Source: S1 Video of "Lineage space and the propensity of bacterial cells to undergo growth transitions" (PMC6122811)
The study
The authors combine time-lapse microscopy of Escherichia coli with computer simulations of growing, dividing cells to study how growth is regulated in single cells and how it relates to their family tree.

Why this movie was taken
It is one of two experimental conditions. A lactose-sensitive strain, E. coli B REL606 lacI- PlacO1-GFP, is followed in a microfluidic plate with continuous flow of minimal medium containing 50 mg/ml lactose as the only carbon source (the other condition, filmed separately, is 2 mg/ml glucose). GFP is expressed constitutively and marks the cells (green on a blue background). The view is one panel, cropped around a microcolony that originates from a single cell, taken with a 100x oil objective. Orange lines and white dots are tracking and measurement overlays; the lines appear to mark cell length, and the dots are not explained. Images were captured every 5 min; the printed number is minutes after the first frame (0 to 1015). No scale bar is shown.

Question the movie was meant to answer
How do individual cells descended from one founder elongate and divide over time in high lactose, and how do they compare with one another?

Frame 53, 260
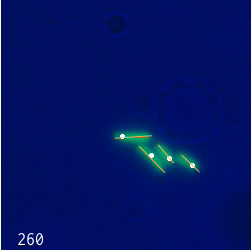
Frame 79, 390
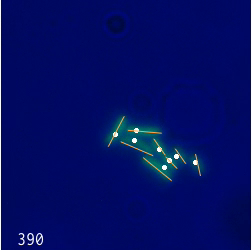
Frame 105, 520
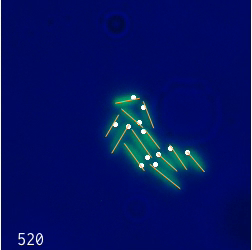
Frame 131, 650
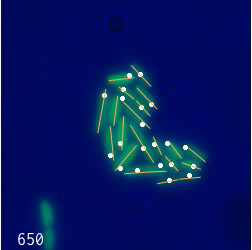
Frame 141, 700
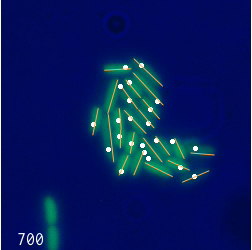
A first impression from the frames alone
A growth difference seen by the founder's granddaughters persists to the end, about 50 descendants against 4. Seen: the founder's daughters divide within minutes of each other (by 155 and 160). The right pair of granddaughters nearly stops at 215-260, and that branch then numbers 4 against 8 cells at 520, 5 against 16 at 650, and about 4 against 50 at 1015, with no right-branch division after 605. Slow-branch cells lie directly beside fast-branch cells in the right arm, so they meet similar medium. Inference: a heritable state (Lac protein level, proton gradient, damage or a mutation) is passed on for several divisions. Known: lacI- cells cannot lower lac expression, so differences in uptake could persist. The strength and length of this memory go beyond the background. It is one family, and late branch identity rests on position.

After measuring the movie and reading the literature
Slow growth runs in one bacterial family branch
In one colony of E. coli fed a toxic level of lactose, one of the founder's two daughters left 4 cells at the end and the other 50, a lopsided family tree that the source paper already plots and reads as relatives sharing a tendency to stop growing.

Two limits come first. There is one lactose colony, and kinship could not be set against physical position for every cell. The tests also show memory of a few generations only.

The founder divides at about 55 min. Its daughters divide almost together, at 155 (right, A) and 160 min (left, B). Then the branches part: A's two cells lengthen at about 0.17 per hour, B's at 0.26 and 0.35. Counting tracks in the authors' tree, A and B hold 4 and 8 cells at 520 min, 5 and 16 at 650, and 4 and 50 at the end, with A's last division at about 605 min. The first reader's counts are right.

Some details need correcting. A made six end branches and lost two, at about 545 and 675 min. Loss is proportionally higher in A (2 of 6 against 8 of 58, p=0.23) and widens the gap without making it. A did not clearly stop at 215-260 min; one B cell slowed then as well. And the colony is not one slow and one fast half: B1, a daughter of B, also leaves only 6 cells, so 44 of 54 survivors come from one granddaughter of the founder.

Is slowness inherited? The founder split alone is modest evidence: independent cells give one as lopsided in 2.3 to 14% of simulated colonies. The rest of the tree is stronger. Among cells born at similar times, 26 of 32 sister pairs and 40 of 48 cousin pairs share the fate of dividing within 3 h or not, against about 51% by chance, and this holds without branch A. Against a long memory, second cousins (41 of 87) and third cousins (58 of 102) match at chance, mother pairs are not significant within B, and within B2 the effect is weak. One slow A cell lay near a B cell that grew and divided, which argues against the medium alone, but that is one pair. The carrier of the state is untested, and a mutation is unlikely but not excluded.

All this is in the source paper. Fig 2d is this tree, with A as its top clade; Fig 2a-c follows an A line to arrest; the text names clusters of arrested and fast cells and the asymmetric tree, S2 Fig tests it, and the glucose tree is nearly symmetric. A first-division split into a slow, dying and a fast sub-lineage was reported in E. coli under streptomycin in 2012 (PMC3527273). The observation is real; the broad reading is the paper's own; the unusually long memory is not supported.

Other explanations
(a) Chance, each cell slowing independently: a share this small for one branch arises in 14% of simulated colonies when division times come from the whole tree and 2.3% when drawn by period. The founder split alone is weak evidence; kin matching across the tree speaks against chance. About 0.12.
(b) Local medium or position: kin lie near kin, so this can mimic kinship, and it was not tested across the colony; only one neighbouring slow/fast pair was measured. About 0.07.
(c) Mutation in A: one A line slows in steps, 0.25, 0.21, 0.075, about 0 /h (Fig 2b), and other branches slow too, which would need several events. Not excluded without sequencing or regrowth. About 0.03.
(d) Tracking error or cell loss as main cause: the first lost A cell leaves a visible gap, and loss cannot close it (a check and arithmetic above). About 0.03.
(e) Smaller size at birth in A: A's line starts shorter (Fig 2a), which delays division, but its growth rate is lower too. A contributor.

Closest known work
PMC6122811 (source, opened): same colony, same tree, same broad conclusion. Left as new: only the written branch counts.
PMC3527273 (opened, passages): E. coli under low streptomycin; as early as the first division the daughters found a slow, dying sub-lineage and a faster one that engulfs it; memory up to three generations; mutation argued against. Same form of result, different stress.
PMC4820279 (opened, passages): same lacI- REL606 lactose system and growth arrest; no family tree in the passages read.
PMC7932692 (opened, passages): sister E. coli cells share growth rate for several generations; no toxic sugar.

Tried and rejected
Tracker swap of an A cell into B at frames 109-110: rejected, the cell leaves and its neighbour divides. Cell loss as the whole cause: rejected, though loss is proportionally higher in A (2 of 6 against 8 of 58, p=0.23). Raw sister and cousin division-time correlations (0.65, 0.57): set aside, confounded with time. First kin test counted some pairs across the two founder daughters; replaced by a check, which leaves them out, with the same result. Long memory across many generations: not supported (second and third cousins at chance). Kinship against position for all cells: not run, since the movie's tracks carry no names linking them to the tree.

